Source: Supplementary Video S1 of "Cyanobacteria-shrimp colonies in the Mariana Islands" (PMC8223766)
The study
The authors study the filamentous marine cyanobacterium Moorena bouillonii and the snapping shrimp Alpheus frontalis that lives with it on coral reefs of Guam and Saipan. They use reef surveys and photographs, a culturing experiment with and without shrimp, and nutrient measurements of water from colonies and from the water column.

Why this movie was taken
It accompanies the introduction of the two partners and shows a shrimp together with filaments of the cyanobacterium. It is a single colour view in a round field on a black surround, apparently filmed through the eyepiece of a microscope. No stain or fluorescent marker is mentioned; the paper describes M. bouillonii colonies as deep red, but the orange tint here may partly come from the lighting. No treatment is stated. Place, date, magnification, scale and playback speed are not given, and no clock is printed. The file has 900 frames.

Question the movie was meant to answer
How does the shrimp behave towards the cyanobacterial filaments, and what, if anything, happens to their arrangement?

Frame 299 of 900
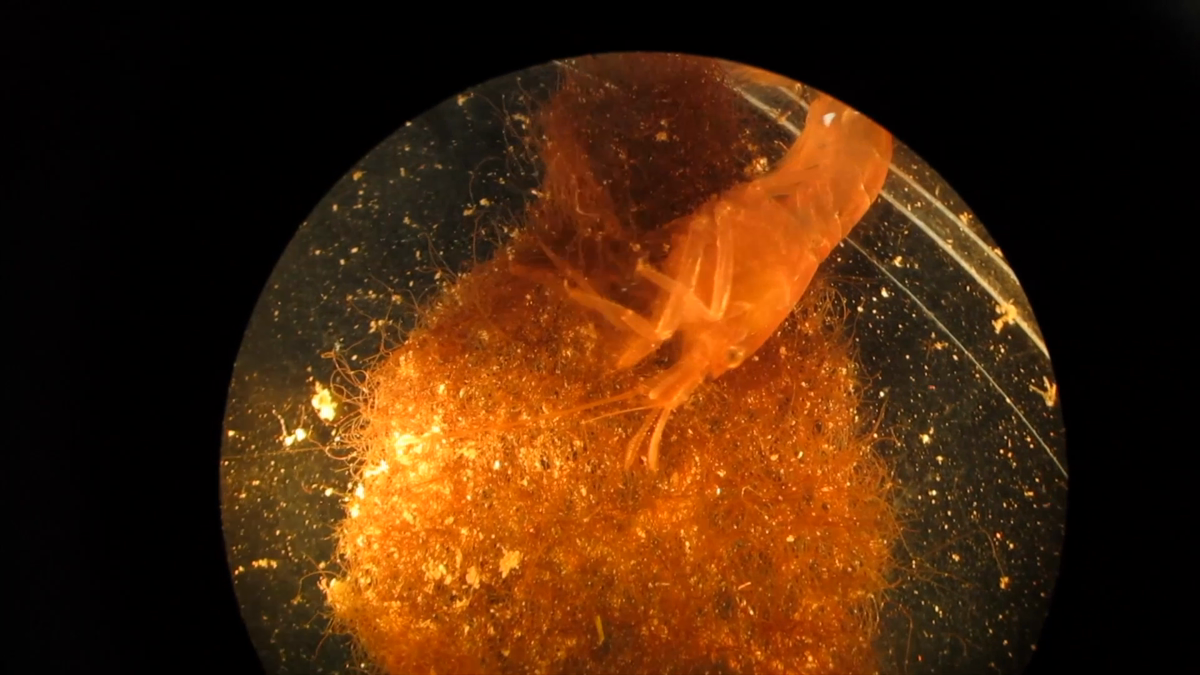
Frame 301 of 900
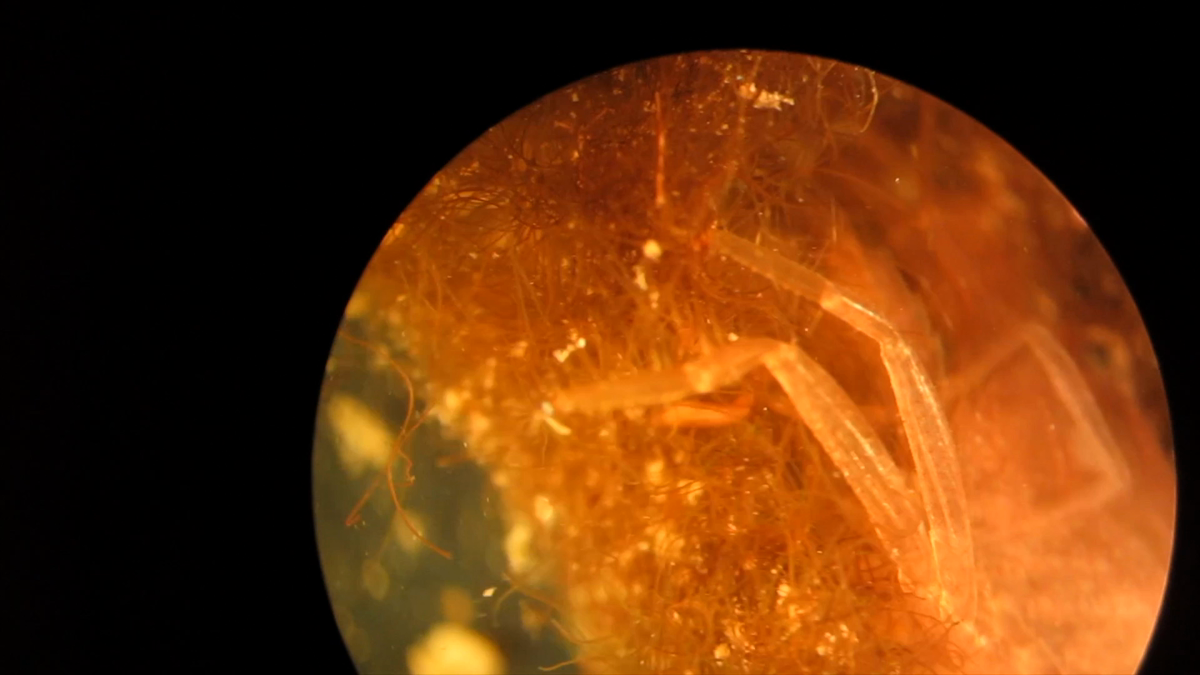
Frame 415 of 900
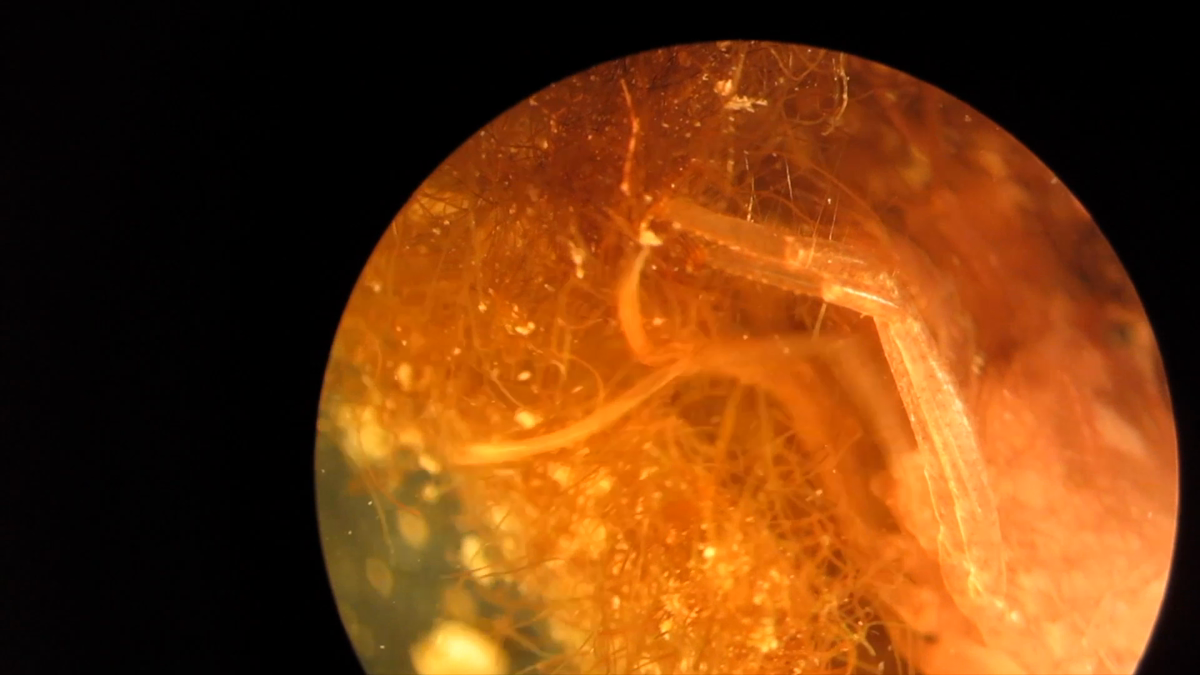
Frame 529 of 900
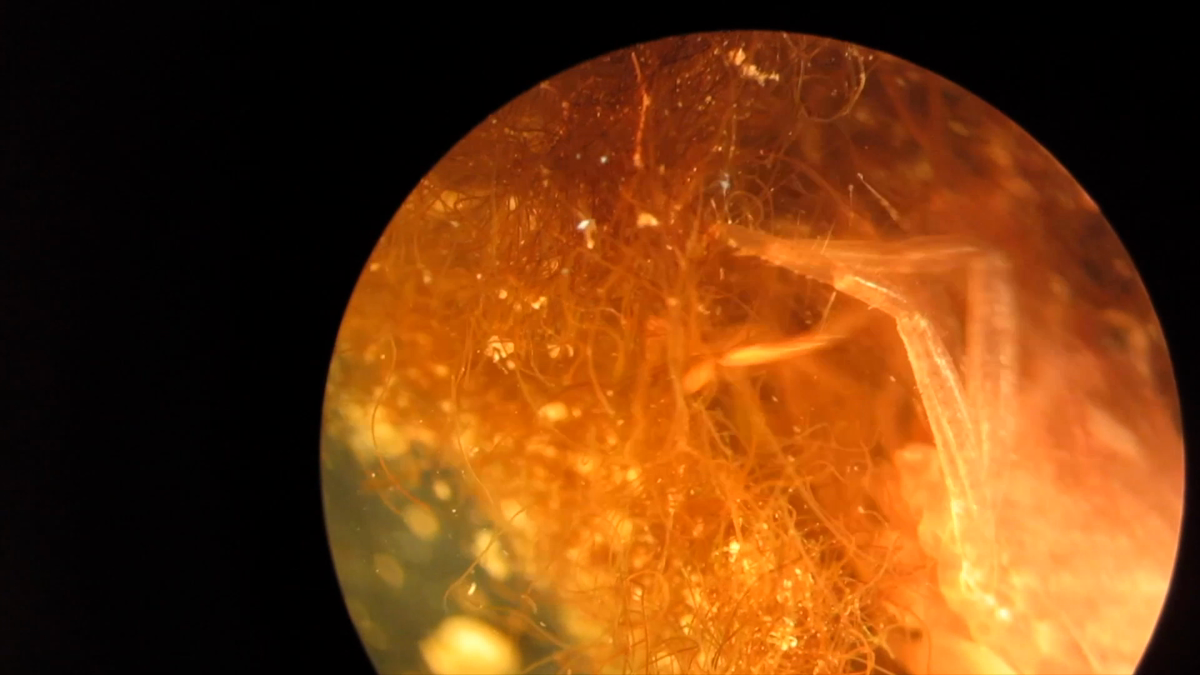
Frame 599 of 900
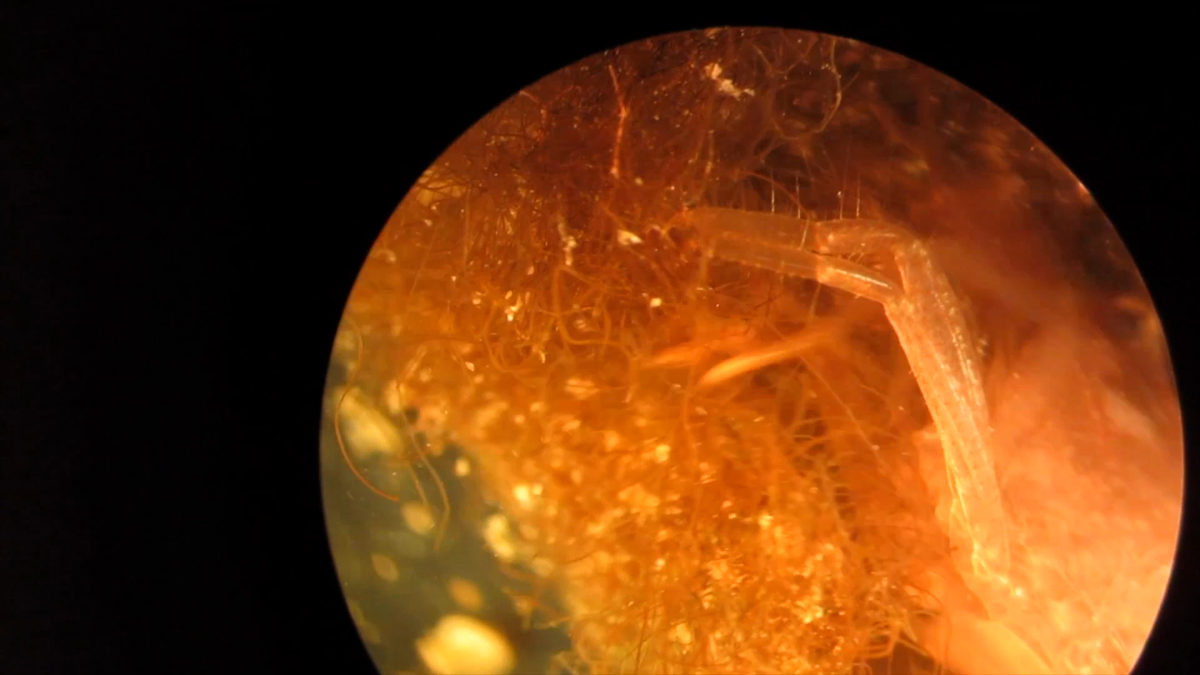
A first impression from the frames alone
Walking legs seem to anchor the felt while slender limbs haul it (brace-and-pull). Seen: the two spined legs keep their ends in the felt for long stretches while slender limbs reach to the margin and withdraw. In two of the three close-view pulls (475-485, 583-599) a lifted walking leg settles beside its partner as the margin comes in, and felt near the planted ends shifts away from the body. Inference: opposing forces let a small animal strain an elastic fabric instead of dragging itself across it. The background names the partnership but gives no division of labour between limbs. Three pulls is a small sample, and the leg may simply be stepping.

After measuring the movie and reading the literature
Shrimp's planted legs may brace its felt-hauling
In three of four hauls filmed in one tube-building shrimp, the felt under its planted walking legs moved the opposite way to the hauled edge while its body moved little, which fits leg bracing, but only one of the four hauls showed a push centred on the legs and leg steps did not set off hauls.

The test that would settle this, taking leg support away and seeing whether the body rather than the felt moves, cannot be run on a finished film. The test that could be run, whether each haul makes a push centred on the legs, succeeded clearly in only one of four hauls. The claim is kept narrow for that reason.

What can be seen is one shrimp in one shot. Two spined walking legs stand in the felt, without a visible step from about frame 315 to 475, while slender limbs reach towards the margin and fold back. The margin comes in at 387, 477, 557 and 583, and is already in as the shot opens. The first reader counted three hauls.

In 3 of 4 hauls the felt at the planted leg ends moves the other way: 12, 35 and 40 pixels, against roughly 95-105 for the margin. The leg base moves 8 pixels or less and the dish hardly at all. Felt and margin movements are opposed over the shot (r = -0.32 to -0.50, p = 0.008 by circular shift, resting on three large events); leg base and margin are not (r = 0.04). A shrimp bracing with legs that already stand in the felt would do this.

Several results go against it. At 477 the felt near the legs moves twice as far as felt further off (35 against 17), but at 387 (13 against 10) and 583 (36 against 35) the upper felt moves almost as one sheet. The weaker 557 haul has almost no counter-shift. When the shrimp leans at 511-523, felt near the legs moves 29 pixels against 11 with no sustained haul. So a sliding sheet or a posture change could produce part of the pattern, though simple rotation fits poorly.

The suggested timing link is not supported. Leg steps overlap 2 of 4 haul onsets, with 1.3 expected by chance (p = 0.43), and 3 of 5 steps have no haul. At 477 the margin moves while the leg is still lifted.

The source text and Figs 1, 5, 6 and 7, with the supplement text returned, give no roles for limbs. Weaver ants bite a leaf edge and walk backwards to pull it in; a shrimp countering within its own felt would differ, if real. Cowles 1913 and Fishelson 1966 were out of reach and may describe it already.

I put bracing by standing legs at 45%, a sliding sheet at 35% and posture at 17%. Force, grip and cause are untested.

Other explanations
1. The upper felt slides or swings as one piece when the edge is hauled, without a leg push. For: nearly uniform shifts at 387 and 583. Against: the 477 gradient. Simple rigid rotation is not a good account: fitted rotation is small and of mixed sign (-0.4, +3.3, -1.4, -1.9 degrees over the four hauls). About 35%.
2. Posture: the shrimp leans or steps and planted felt follows. For: the 511-523 lean gives a leg-centred shift with no sustained haul; step timing is at chance. Against: the leg base moves 8 px or less in the three large hauls while felt moves 12-40. About 17%.
3. Camera or stage drift or splices. Against: dish blob 2 px or less per haul; no cuts inside the shot. About 3%.
Separate claim, that setting a leg down starts each haul: 2 of 4 onsets, p = 0.43; the 387 and 557 hauls have no step and the 477 haul begins with the leg lifted. Unsupported, under 10%, though four events cannot exclude a weak link.

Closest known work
Nearest opened on the animal: PMC8223766 (source, passages), weaving stated, no limb roles; PMC4129413 (opened, passages), the 'sewing' shrimp ties filaments to sea fans, no limb mechanics, cites Fishelson 1966.
Nearest opened on the behaviour: PMC3997362 (opened, passages), weaver ants bite the edge of a leaf and walk backwards to pull it inwards, often in chains. Same: hauling a sheet edge to build a nest. Different: many workers, a stiff leaf, and the whole body walks back.
Left as new, if real: one animal hauling and countering within the same felt with its body nearly still. Cowles 1913 and Fishelson 1966 were not available to read and may already describe it. From memory only, early accounts of a related Alpheus say slender legs are used like needles; a lead, not a test.

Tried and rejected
Leg placement as trigger: unsupported, 2 of 4, p = 0.43. Leg-centred push in every haul: failed, 1 of 4 clear. Rigid rotation of the upper felt: small, mixed sign. Camera drift: excluded by the dish blob. Dense patch matching through margin and mid-felt was unreliable during hauls because of blur, so its large mid-felt values are not used. The early top-fleck track (301-321) jumps and frames before 323 were left out of correlations. No wide-view tracking was completed; those views were only looked at.

